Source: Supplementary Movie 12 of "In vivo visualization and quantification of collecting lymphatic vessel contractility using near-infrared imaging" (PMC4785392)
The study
The authors develop ways to film and measure the contractility of collecting lymphatic vessels in living, anaesthetised mice, using a near-infrared fluorescent tracer carried in the lymph.

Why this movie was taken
It tests the method non-invasively, through intact skin. The lower hind limb of an albino C57BL/6J mouse was freed of fur and the tracer P20D680 (5 µL, 20 µmol/L) was injected into the paw skin; grey brightness is tracer inside the collecting lymphatic vessels between the ankle and the popliteal region. Frames labelled "Pre-NO donor" are baseline; for those labelled "Post-NO donor", a thin layer of ointment containing glyceryl trinitrate (a nitric oxide donor) had been put on the skin, and filming began 3 min later. The ointment itself affects the fluorescent signal, so overall brightness may not be comparable between the parts. Each recording lasted about 3 min at 2.5 frames/s, 15x magnification, shown at 10x speed. The clock probably restarts for the second part (not certain). Scale bar 1000 µm.

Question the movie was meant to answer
Do the contractions of the vessels differ before and after the nitric oxide donor, and if so, how?

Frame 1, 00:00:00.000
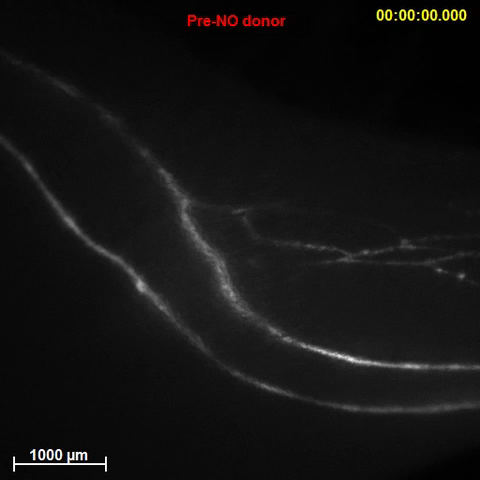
Two collecting lymphatic vessels carry tracer-laden lymph from the paw up the lower leg, and both are filled along their visible length at baseline. Finer branching lymphatics, probably pre-collectors or dermal capillaries, lie beside the inner collector, and one faint branch appears to join it.

Collectors are known to be chains of lymphangions, short pumping segments separated by one-way valves. Lymphatic muscle cells in the wall fire spontaneous action potentials, calcium enters, and the segment squeezes lymph past the next valve, then relaxes and refills. Endothelial cells tune this rhythm by releasing nitric oxide when flow shears them; through cGMP, it relaxes the muscle. Glyceryl trinitrate should impose nitric oxide from outside, override this local timing, and probably weaken or slow pumping.

Tracer is unevenly distributed: the inner collector is brightest where it is narrow and straight, and broader and more mottled along its bend, while the outer one has a small bright bulge that may be a valve sinus. These differences could reflect lymph filling or contraction phase, but vessel depth and scattering by skin would also produce them. A single frame cannot show pumping; rhythmic changes in brightness or width at fixed sites would.

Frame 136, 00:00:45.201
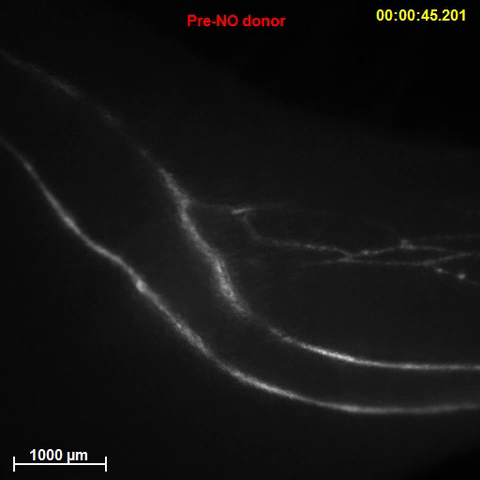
The collectors pump spontaneously at baseline, and their segments keep different rhythms. In the outer collector, lymphatic muscle beside the bulge squeezes and refills about every 4 s, with low points near 6, 10, 13, 17, 22, 26, 30, 37, 41 and 44 s. In the inner collector, the bend empties less regularly, every 5 to 6 s or more, and is bright at 7 s, dim at 14 s and bright again at 30 s. The straight part is slower still, filling to a peak about every 14 s (13, 27 and 42 s). The joining stretch between them is continuous at 0 and 30 s but much emptier at 22 s, so neighbouring segments hold different volumes of lymph, as expected if lymphangions squeeze and refill in turn.

Different rates, even along one vessel, point to separate local pacemakers rather than to breathing, illumination or skin movement.

The side branch is active too: the bright spot where it turns toward the inner bend pulses about every 4 s, out of step with the outer collector. It is therefore probably a pre-collector with valves and some muscle, although lymph displaced by the inner collector could contribute. Depth may still explain static differences, but not these.

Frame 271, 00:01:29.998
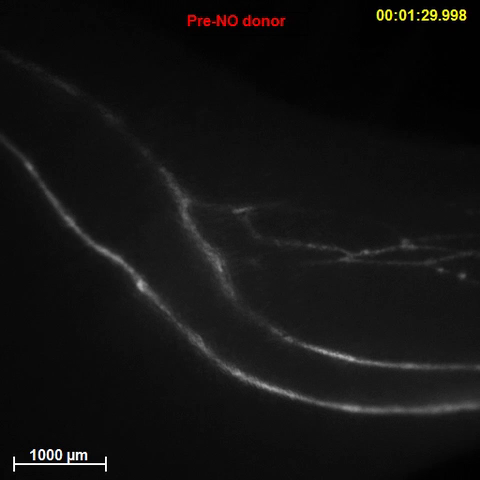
The collectors keep pumping at baseline, and adjoining segments of the outer vessel are often out of step. At 52 s the segment beside the bulge holds tracer while the neighbouring curved stretch is thin and dim; at 67 s the segment is at a bright peak while the curved stretch is emptied; at 82 s the pattern is reversed. Lymphatic muscle is probably squeezing one lymphangion while its neighbour refills, with a valve likely between them, although passive displacement by a more distant contraction could contribute. The segment beats every 3.5 to 4 s through this interval, with twelve low points between 48 and 89 s, so each of these states lasts only a second or two.

In the inner collector, the straight part peaks near 59, 71 and 83 s, and tracer reaches the joining stretch 1 to 2 s after each peak before that stretch nearly empties again. This order favours onward transfer from the straight part. The bend beyond empties at 61, 73 and 91 s, and at 56 and 80 s its middle thins while its lower end swells.

The side branch keeps pulsing about every 4 s, so the rhythm is not confined to the two collectors.

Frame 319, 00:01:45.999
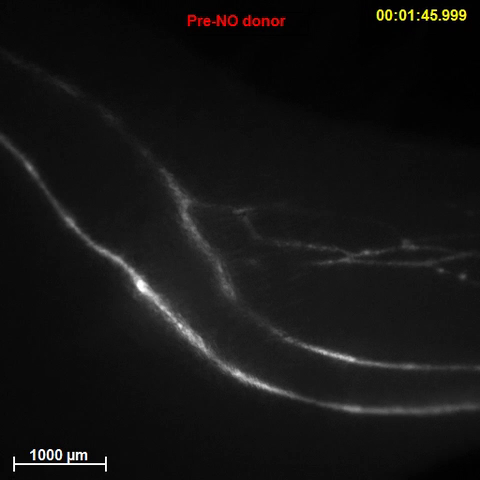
Lymphatic muscle in the outer collector completes four beats in this interval. The segment beside the bulge is full near 91, 95, 99 and 103 s and again at 106 s, and it is low near 93, 97, 100 and 104 s, so the interval is 3 to 4 s. During several refills tracer gathers first at the end next to the curved stretch and then reaches the bulge, and the bulge stays bright, as a valve sinus would. Lymph probably moves from the curved stretch past the bulge, but a spreading wave of relaxation could look similar.

In the inner collector, the straight part peaks near 97 s and tracer then appears in the joining stretch at 98 s, as at earlier peaks. At the same moment the middle of the bend thins and the end nearest the straight part bulges, and this repeats at 105 s. A short stretch of muscle is probably contracting while its neighbour holds lymph, caught between the squeeze above and inflow from below. The bend and the outer segment empty at different moments and rates, which supports separate local pacemakers.

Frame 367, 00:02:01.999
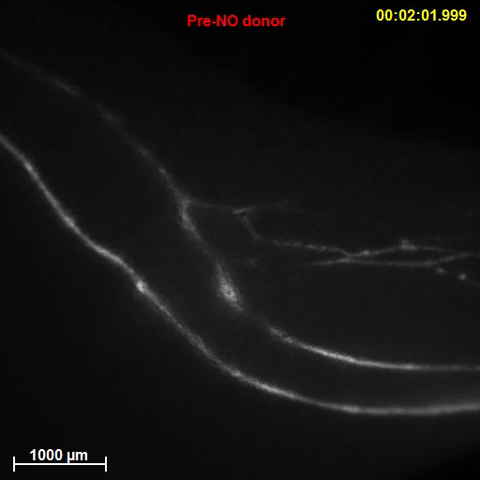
Lymphatic muscle in the outer collector repeats its cycle about every 3.7 s: the segment beside the bulge is low near 107, 111, 115, 119 and 122 s and full near 109, 113, 117 and 121 s. Here it alternates with the curved stretch upstream. The curved stretch is full when the segment is empty at 115 and 119 s, and emptied when the segment is full or filling at 116 and 121 s. This repeated exchange favours lymph transfer from one lymphangion to the next over relaxation alone.

In the inner collector, the end of the bend nearest the straight part empties at 116 s just as the upper bend becomes broad and bright, then refills by 119 s, consistent with one onward ejection toward the side branch. At 122 s the pattern reverses: mid-bend thins and that end swells into a bright pouch, much as at 98 s. The mid-bend muscle is probably contracting and trapping or pushing lymph back against a closed valve, since the joining stretch stays nearly empty. Valve leaflets are not resolved, so this remains inference.

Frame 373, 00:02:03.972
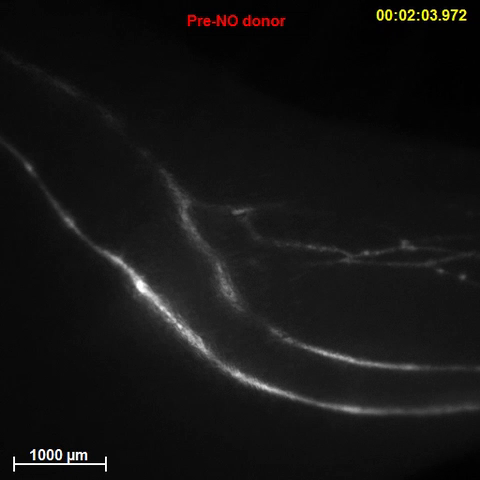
Lymphatic muscle beside the bulge in the outer collector relaxes, and the segment refills within about 2 s of emptying. Tracer increases first at its end next to the curved stretch, reaches the bulge by about 123 s, and then widens and brightens the whole segment by 124 s. Over the same interval the vessel beyond the bulge, well filled at 122 s, narrows and dims, as does the far end of the curved stretch. The curved stretch is probably squeezing lymph in while the lymphangion beyond the bulge contracts and passes on its earlier load. The filling order favours this, but some backflow through the bulge cannot be excluded.

In the inner collector, the pouch shrinks as mid-bend fills again, while the joining stretch stays nearly empty. Mid-bend muscle is probably relaxing and letting displaced lymph spread back, which supports a closed valve or a constricted joining stretch. The vessel beyond the side branch thins simultaneously, so lymph returning from there could also contribute.

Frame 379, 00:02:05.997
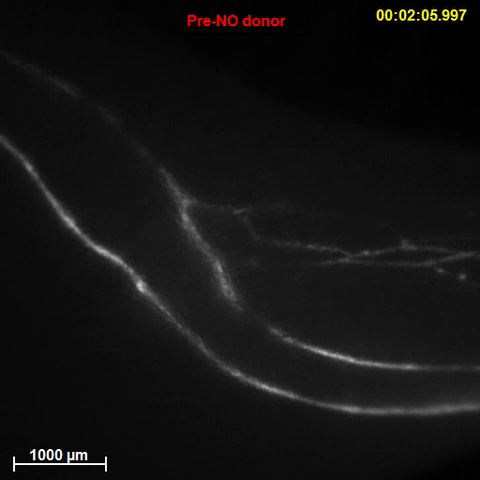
Lymphatic muscle beside the bulge in the outer collector contracts and ejects the lymph it had just received. The segment is still broad at about 124.4 s, but within 0.8 s it narrows sharply and the vessel beyond the bulge widens and brightens. This reciprocal change is the clearest sign so far of transfer past the bulge, which stays bright and is probably a valve sinus. The end next to the curved stretch empties last, perhaps because contraction spreads back from the bulge, or because lymph is still entering there.

The segment was empty at 122 s and is empty again by 126 s, so this cycle lasts about 4 s, like those before it.

The inner bend stays filled, with little change, so its muscle is not following this beat. The bright spot on its side branch fades to a low point at 126 s, as in each of its own cycles of about 4 s, so the branch is probably a valved pre-collector emptying and refilling.

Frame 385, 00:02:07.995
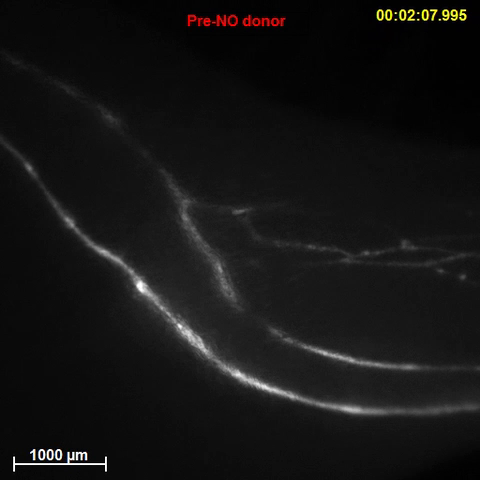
Lymphatic muscle beside the bulge in the outer collector relaxes again, and the segment refills over about 2 s, more slowly than the 0.8 s ejection before it. This repeats the roughly 4 s cycle, about 15 beats per minute.

The whole segment widens by 127.2 s, with no clear filling front, and its end next to the curved stretch becomes brightest at 128 s. The adjoining curved stretch brightens too while its far end thins, so lymph is probably arriving from upstream. Beyond the bulge the vessel narrows and dims, probably because that lymphangion is contracting and sending its load onward. The bulge itself brightens, perhaps as lymph collects at a closed valve; some backflow remains possible.

The inner bend stays filled, but a short stretch beyond its side branch gains tracer as the vessel farther on dims. The bright spot on that branch refills as well, completing its own cycle.

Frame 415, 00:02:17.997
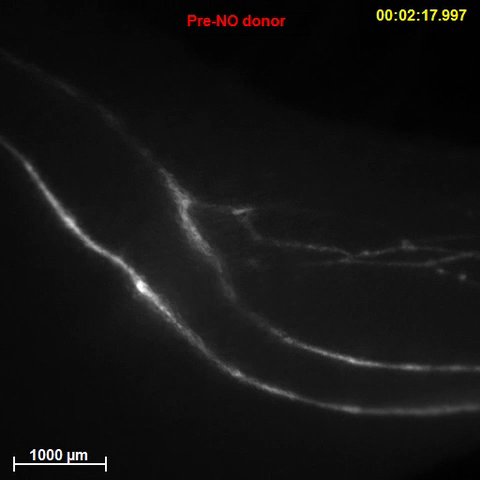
Lymphatic muscle beside the bulge in the outer collector beats slightly faster here, every 3 to 4 s. The segment, full at 128 s, narrows by 129 s as the vessel beyond the bulge widens, and refills by 131 s. At 132 to 133 s it is full at its end next to the curved stretch but thin beside the bulge; by 134 s lymph lies beside the bulge instead, and at 135 s the segment has emptied. It refills from the curved end at 136 s and is full by 137 s. At 138 s the curved end is thin while tracer lies at and beyond the bulge. This repeated order, first upstream, then at the bulge, then beyond it, supports one-way transfer past a valve.

The lower inner bend contracts less often. At 131 s mid-bend thins and the end nearest the straight part swells into a pouch, as at 122 s, then the bend evens out. At 137 s the straight part loses tracer while the joining stretch gains it, and by 138 s the lower end has emptied and the upper bend near the side branch is broad and bright. The straight part has probably contracted into the joining stretch while the lower bend drove its lymph onward. The side branch continues its own cycle of 4 to 5 s.

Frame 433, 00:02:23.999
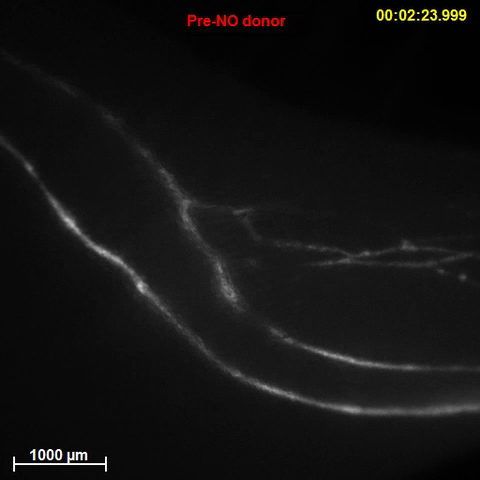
Lymphatic muscle beside the bulge in the outer collector completes another fill-and-eject cycle, about 4 s between its low points at 139 and 143 s. The segment refills from its end next to the curved stretch by 140 s and is broad and bright along its length by 142 s. Within the 1.6 s after 142.4 s it has narrowed and dimmed, while the vessel beyond the bulge stays filled. Slow filling and faster ejection persist, and small variations in interval are expected of a spontaneous pacemaker sensitive to filling.

In the inner collector, lymph spreads from the broad upper bend back to the emptied lower end by 140 s, while the joining stretch becomes nearly empty, so part of the load driven up at 138 s probably returned. By 144 s mid-bend has thinned and the lower end forms its pouch again, as at 98, 122 and 131 s, while the vessel beyond the side branch brightens slightly. Mid-bend muscle probably contracts and pushes lymph both ways, with a valve or constriction blocking further backflow.

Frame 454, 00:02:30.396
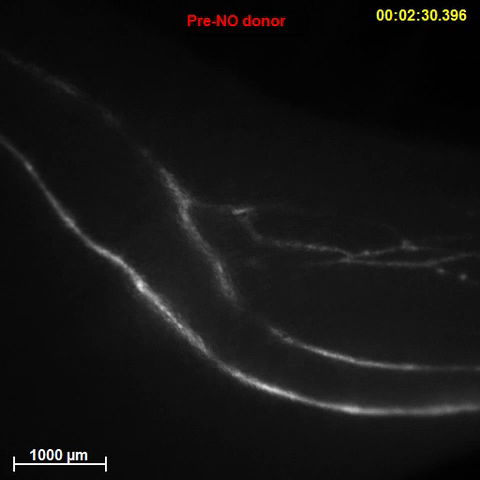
Lymphatic muscle beside the bulge in the outer collector completes one more beat, a little slower at nearly 5 s, and ejects less completely. The segment refills along its length by 145 s, is broad and bright at 146.4 s, narrows through 148.4 s while keeping more tracer than at 144 s, and is broad again by 150.4 s. Narrowing starts next to the bulge while the end beside the curved stretch still holds lymph at 147 s, which favours contraction spreading back from the bulge, against the inferred flow.

The vessel beyond the bulge thins along with the segment instead of widening, so this beat shows no clear transfer. Probably both lymphangions contract nearly together and the farther one passes its load on, though some lymph may be pushed back.

In the inner collector, the pouch shrinks and lymph evens out along the bend, probably as mid-bend muscle relaxes. The joining stretch stays nearly empty, and the vessel beyond the side branch has dimmed by 150 s, consistent with emptying there.

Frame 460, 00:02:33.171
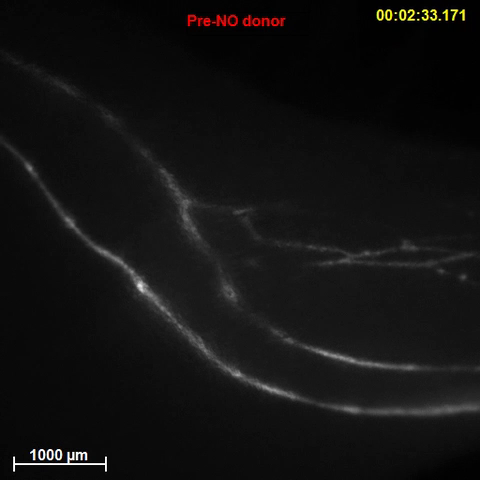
Lymphatic muscle beside the bulge in the outer collector contracts again, roughly 4 to 5 s after its last beat. The segment is fullest at 151.2 s, then narrows next to the bulge within 0.8 s and thins along its length by 153.2 s. Its end beside the curved stretch again empties last, and the formerly dim junction there now holds tracer. This supports contraction spreading back from the bulge, perhaps pushing some lymph into an upstream valve sinus. The vessel beyond the bulge thins simultaneously, as in the previous beat, so the two lymphangions are probably contracting nearly together.

In the inner collector, mid-bend thins from 152 s, the lower pouch swells by 152.4 s, and the vessel beyond the side branch fills at the same time. This is the clearest sign here of onward ejection with some backward displacement. The pouch's dim centre may reflect valve leaflets within a sinus, though they are unresolved. By 153.2 s the pouch fades and the joining stretch gains tracer, through leakage back or refilling from the straight part.

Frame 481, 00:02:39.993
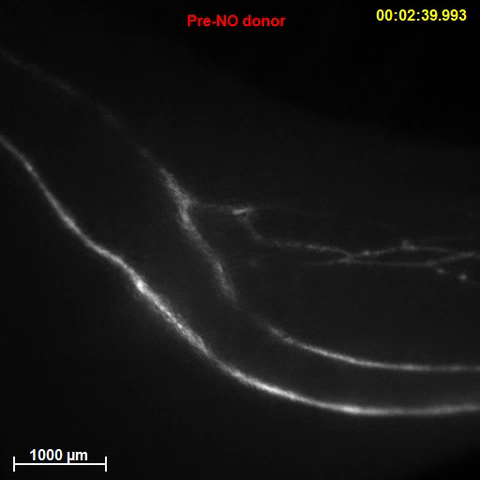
Lymphatic muscle beside the bulge in the outer collector completes another roughly 4 s beat, and this contraction again spreads back from the bulge. The segment refills from 154 s and is broad along its length by 155.2 s. At 156.4 s it has narrowed next to the bulge, while its end beside the curved stretch is swollen and bright; by 157.2 s that end has emptied too. The curved stretch then dims while its far end brightens, perhaps as the contraction continues upstream or some lymph is pushed back.

The vessel beyond the bulge widens between 156.4 and 158.4 s, so onward transfer probably resumed after two beats without clear evidence of it. By 160 s the segment, its farther neighbour and the curved stretch are all well filled, probably in diastole.

In the inner collector, the pouch disappears and the bend stays evenly filled, with no further contraction visible, consistent with its slower pacemaker. The vessel beyond the side branch fades progressively, probably passing on its earlier load, while the joining stretch empties again, so its brief gain brought no lasting refill.

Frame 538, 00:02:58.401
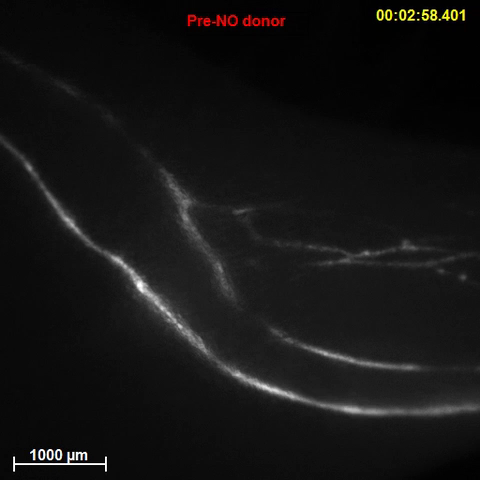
Lymphatic muscle keeps the outer collector cycling at baseline, now every 4 to 6 s. The segment beside the bulge is low near 162, 168, 172 and 177 s and full near 161, 166, 171, 175 and 179 s. At 166 s the bulge and the vessel beyond it are bright while the curved stretch is dimmer, consistent with onward transfer, and several refills again begin at the end next to the curved stretch. The peaks are brighter than early in the recording, so this vessel now carries more tracer.

In the inner collector, mid-bend muscle contracts again near 162 s and the lower pouch swells. At 173 s the whole lower bend empties and takes several seconds to refill. The straight part fills briefly at 160 to 163 s and then fades. Its end farthest from the bend is by 178 s only a faint thread, ending at a fairly sharp border that has been visible since about 116 s. That end has faded gradually throughout the recording without narrowing, so the lymph arriving from the paw is probably becoming poorer in tracer; a local constriction fits less well. The border may mark a valve. The joining stretch stays nearly empty, so little lymph visibly collects there.

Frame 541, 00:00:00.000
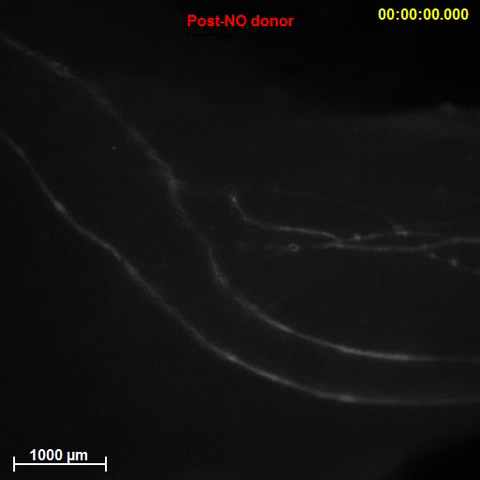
The preparation has moved from baseline to glyceryl trinitrate exposure, and the restarted clock marks a gap during which no pumping was seen. Baseline ended with the segment beside the bulge in the outer collector still full and the inner joining stretch almost empty.

After the donor, both collectors hold a dimmer, more evenly spread column of tracer. The ointment can account for general dimming, but the fine branches have faded much less than the outer collector, so that collector probably also carries less tracer or is narrower here. The segment beside the bulge is now thin, and the bulge barely stands out.

In the inner collector, the joining stretch now connects the straight part to the bend. Nitric oxide could have relaxed a constricted segment through cGMP, but this stretch also filled at times during baseline. Neither vessel looks clearly dilated, although faint signal makes width unreliable. This single moment cannot distinguish altered tone from contraction phase or tracer clearance; slowed or weakened pumping must be judged from later cycles.

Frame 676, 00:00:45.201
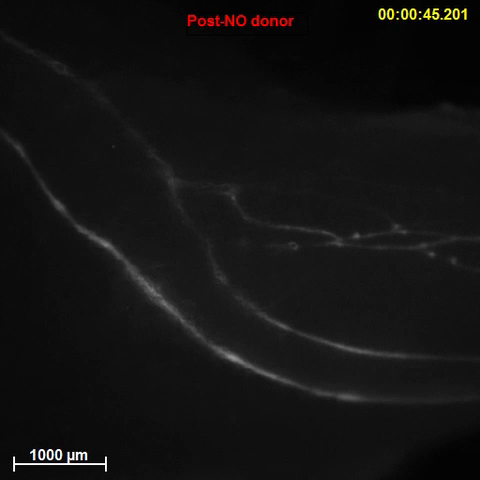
Lymphatic muscle in the outer collector now beats less often and in a new, coordinated way. Lymph fills the segment beside the bulge near 3, 15, 21, 29, 36 and 45 s, so most beats are about 7 s apart, with longer gaps of 11 and 9 s, against about 4 s at baseline. In each beat tracer brightens the curved stretch, then the segment, then the vessel beyond the bulge within about 1 s, and each emptying follows in the same order. At baseline these segments were mostly out of step. The muscle is probably conducting one contraction along the whole visible vessel at 2 to 3 mm/s, pushing a bolus of lymph toward the knee. Nitric oxide would be expected to slow the pacemaker through cGMP; changed inflow or the time elapsed could contribute.

The side branch and the inner collector where the branch joins it also cycle, about every 5 to 6 s. In the inner collector the straight part empties near 15, 25 and 43 s, each time as the joining stretch fills, consistent with forward transfer. At 22 to 23 s the lower pouch swells while the joining stretch is nearly empty, as at baseline.

The donor has therefore not stopped pumping. The outer segment was thin when this recording began because it was between beats.

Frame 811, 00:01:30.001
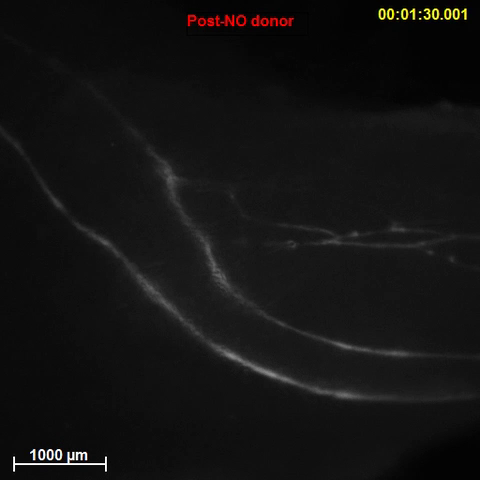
Lymphatic muscle in the outer collector keeps its slower rhythm under the nitric oxide donor, with the segment beside the bulge filling near 51, 58, 63, 70, 77, 84 and 90 s, about 6 to 7 s apart. Most beats travel as one wave from the curved stretch past the bulge, emptying each segment in turn. The beats at 58 and 63 to 64 s are exceptions: lymph swells the vessel between the curved stretch and the bulge, but the vessel beyond fills only weakly. Contraction was probably blocked or nearly simultaneous there, or the onward lymphangion did not accept the load. Full waves return from 70 s. Between beats the vessel is thin and refills slowly, a long diastole rather than a failure to fill.

In the inner collector, the straight part empties near 53, 65, 71, 82 and 90 s, and the joining stretch gains tracer with most of these, strongly at 71, 81 and 90 s; the bend becomes full at 82 to 85 and 90 s. Mid-bend thins around the lower pouch near 56, 68 and 75 s, so local backward displacement persists.

The side branch empties and refills about every 5 to 6 s, and its emptying coincides with brightening of the collector where it joins. This favours a valved pre-collector delivering lymph into the inner collector.

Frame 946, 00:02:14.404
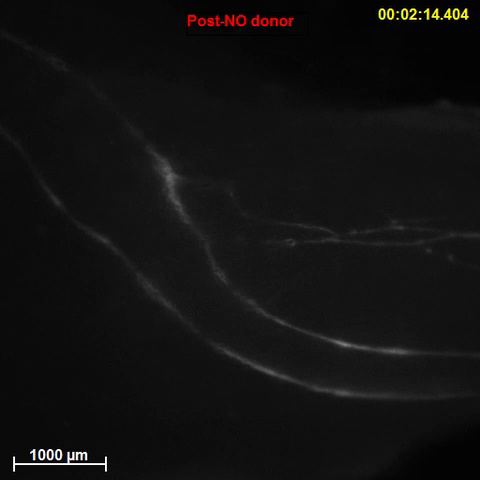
Lymphatic muscle in the outer collector sends six more waves past the bulge, filling the segment near 91, 97, 105, 111, 118 and 125 s. It then pauses, and no beat is seen from 127 s to the end of this interval. The curved stretch empties first and the vessel beyond the bulge about 0.8 s later. At 112 and 126 s some lymph also collects at the far end of the curved stretch as the wave leaves, probably because part of it is pushed back toward the paw. The thin vessel at 112 and 134 s is thus the emptied phase after a beat or a long pause, not a steady loss of lymph.

The inner collector cycles on its own schedule. Mid-bend thins and the lower pouch swells near 96, 102, 108 and 119 s, about every 6 s at first. Between these, the straight part empties through the joining stretch at about 111 s, filling the whole bend by 112 s, and again at 134 s, when the upper bend and the vessel farther on brighten. These are the clearest forward ejections so far, and the joining stretch is nearly empty again within seconds, so nitric oxide has not left it permanently relaxed.

The side branch empties and refills about every 5 to 6 s, and the collector at its junction brightens as it empties.

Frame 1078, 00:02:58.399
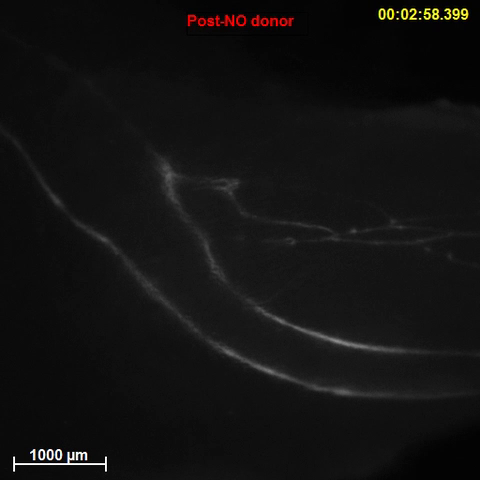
Lymphatic muscle keeps both collectors pumping to the end of this recording, but the outer one is slow and irregular. Waves pass the bulge near 137, 144, 151 and 159 s, then none follows for about 16 s. At about 166 s lymph refills the curved stretch without any contraction there, and the next beat, at 175 s, swells the segment beside the bulge but barely fills the vessel beyond. This outer segment beat about 22 times in these 3 min, half the roughly 44 at baseline. Its brightness still fell by about 70% with each beat, against about 53% before, so emptying does not look weaker; brightness is only a rough guide to volume.

In the inner collector, the straight part empties near 135, 151, 164 and 175 s, as tracer enters the joining stretch and then the bend. These cycles of 11 to 16 s resemble the slow baseline cycles there, so this segment has not clearly slowed. Between them the lower pouch recurs, near 141 and 172 s.

The side branch keeps cycling, less regularly toward the end, and has averaged 5 to 6 s under the donor instead of about 4 s. Slowing is therefore clear in the outer collector and modest in the branch. Nitric oxide is the likely cause, but without ointment alone for comparison it is not proved.

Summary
Collecting lymphatics are known to move lymph by spontaneous contraction of muscle-coated segments separated by valves. At baseline, the outer collector's segment beside the bulge beat about 44 times in 3 min (median interval 4 s), filling over about 2 s and emptying in roughly 1 s. Adjoining segments were largely out of step. The side branch pulsed about every 4 s too. The inner collector was slower: its bend repeatedly thinned while a lower pouch swelled (98, 122, 131, 144 and 152 s), and its straight part cycled roughly every 15 s while its far end gradually lost tracer.

Under glyceryl trinitrate, the outer collector beat about 22 times in 3 min, usually every 7 s with pauses of 11 to 16 s. Nearly every beat was one wave along about 6 mm, from the curved stretch past the bulge, at about 3 mm/s. The side branch slowed to about 5.3 s. The inner pouch recurred, and the straight part repeatedly emptied through the joining stretch (111, 134, 149 and 163 s).

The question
Yes, the contractions differ. In the outer collector they became about half as frequent (15 to 7 per minute) and far better coordinated. Emptying was not weaker: brightness fell by about 70% per beat, against 53% before, though ointment and tracer changes make this a rough guide. Apparent vessel width hardly changed, so lasting dilation is not evident. The side branch slowed by about a quarter, while the inner straight part did not clearly slow. Slower beating fits nitric oxide acting on the lymphatic pacemaker; in mice, removing basal nitric oxide is reported to enhance contractile activity [PMC4789262]. Cause is not proved: this is one animal, with a gap between recordings and no ointment-only control. In another movie of this paper, a flank vessel given vehicle kept about 4 beats per minute throughout.

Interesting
1. Under the donor, local, unsynchronised beats gave way to whole-vessel forward waves; at baseline, emptying within the segment beside the bulge ran backward more often than forward. With fewer competing pacemakers firing, one upstream site may capture the vessel. In rat vessels, raised inflow pressure favours forward conduction, whereas pulsatile nitric oxide has little effect on direction [PMC12148206], so altered inflow is a rival explanation. The change is sure, its cause a guess. Test: calcium imaging of lymphatic muscle with ointment alone and with measured inflow pressure.

2. The inner bend repeatedly pushed lymph backward into the same pouch, before and after the donor, suggesting a fixed valve or constriction at the joining stretch. The pouch is clear; the valve is a guess. Test: image valve endothelium (Prox1 reporter) and track flow direction.

3. The side branch pulses in both parts, and under the donor it empties as the collector at its junction brightens. It is probably a contractile, valved pre-collector. Segments may differ in sensitivity to nitric oxide, since the inner straight part kept its pace. The pulsing is sure, the muscle coat inferred. Test: stain for smooth muscle actin and valves, and compare donor doses.

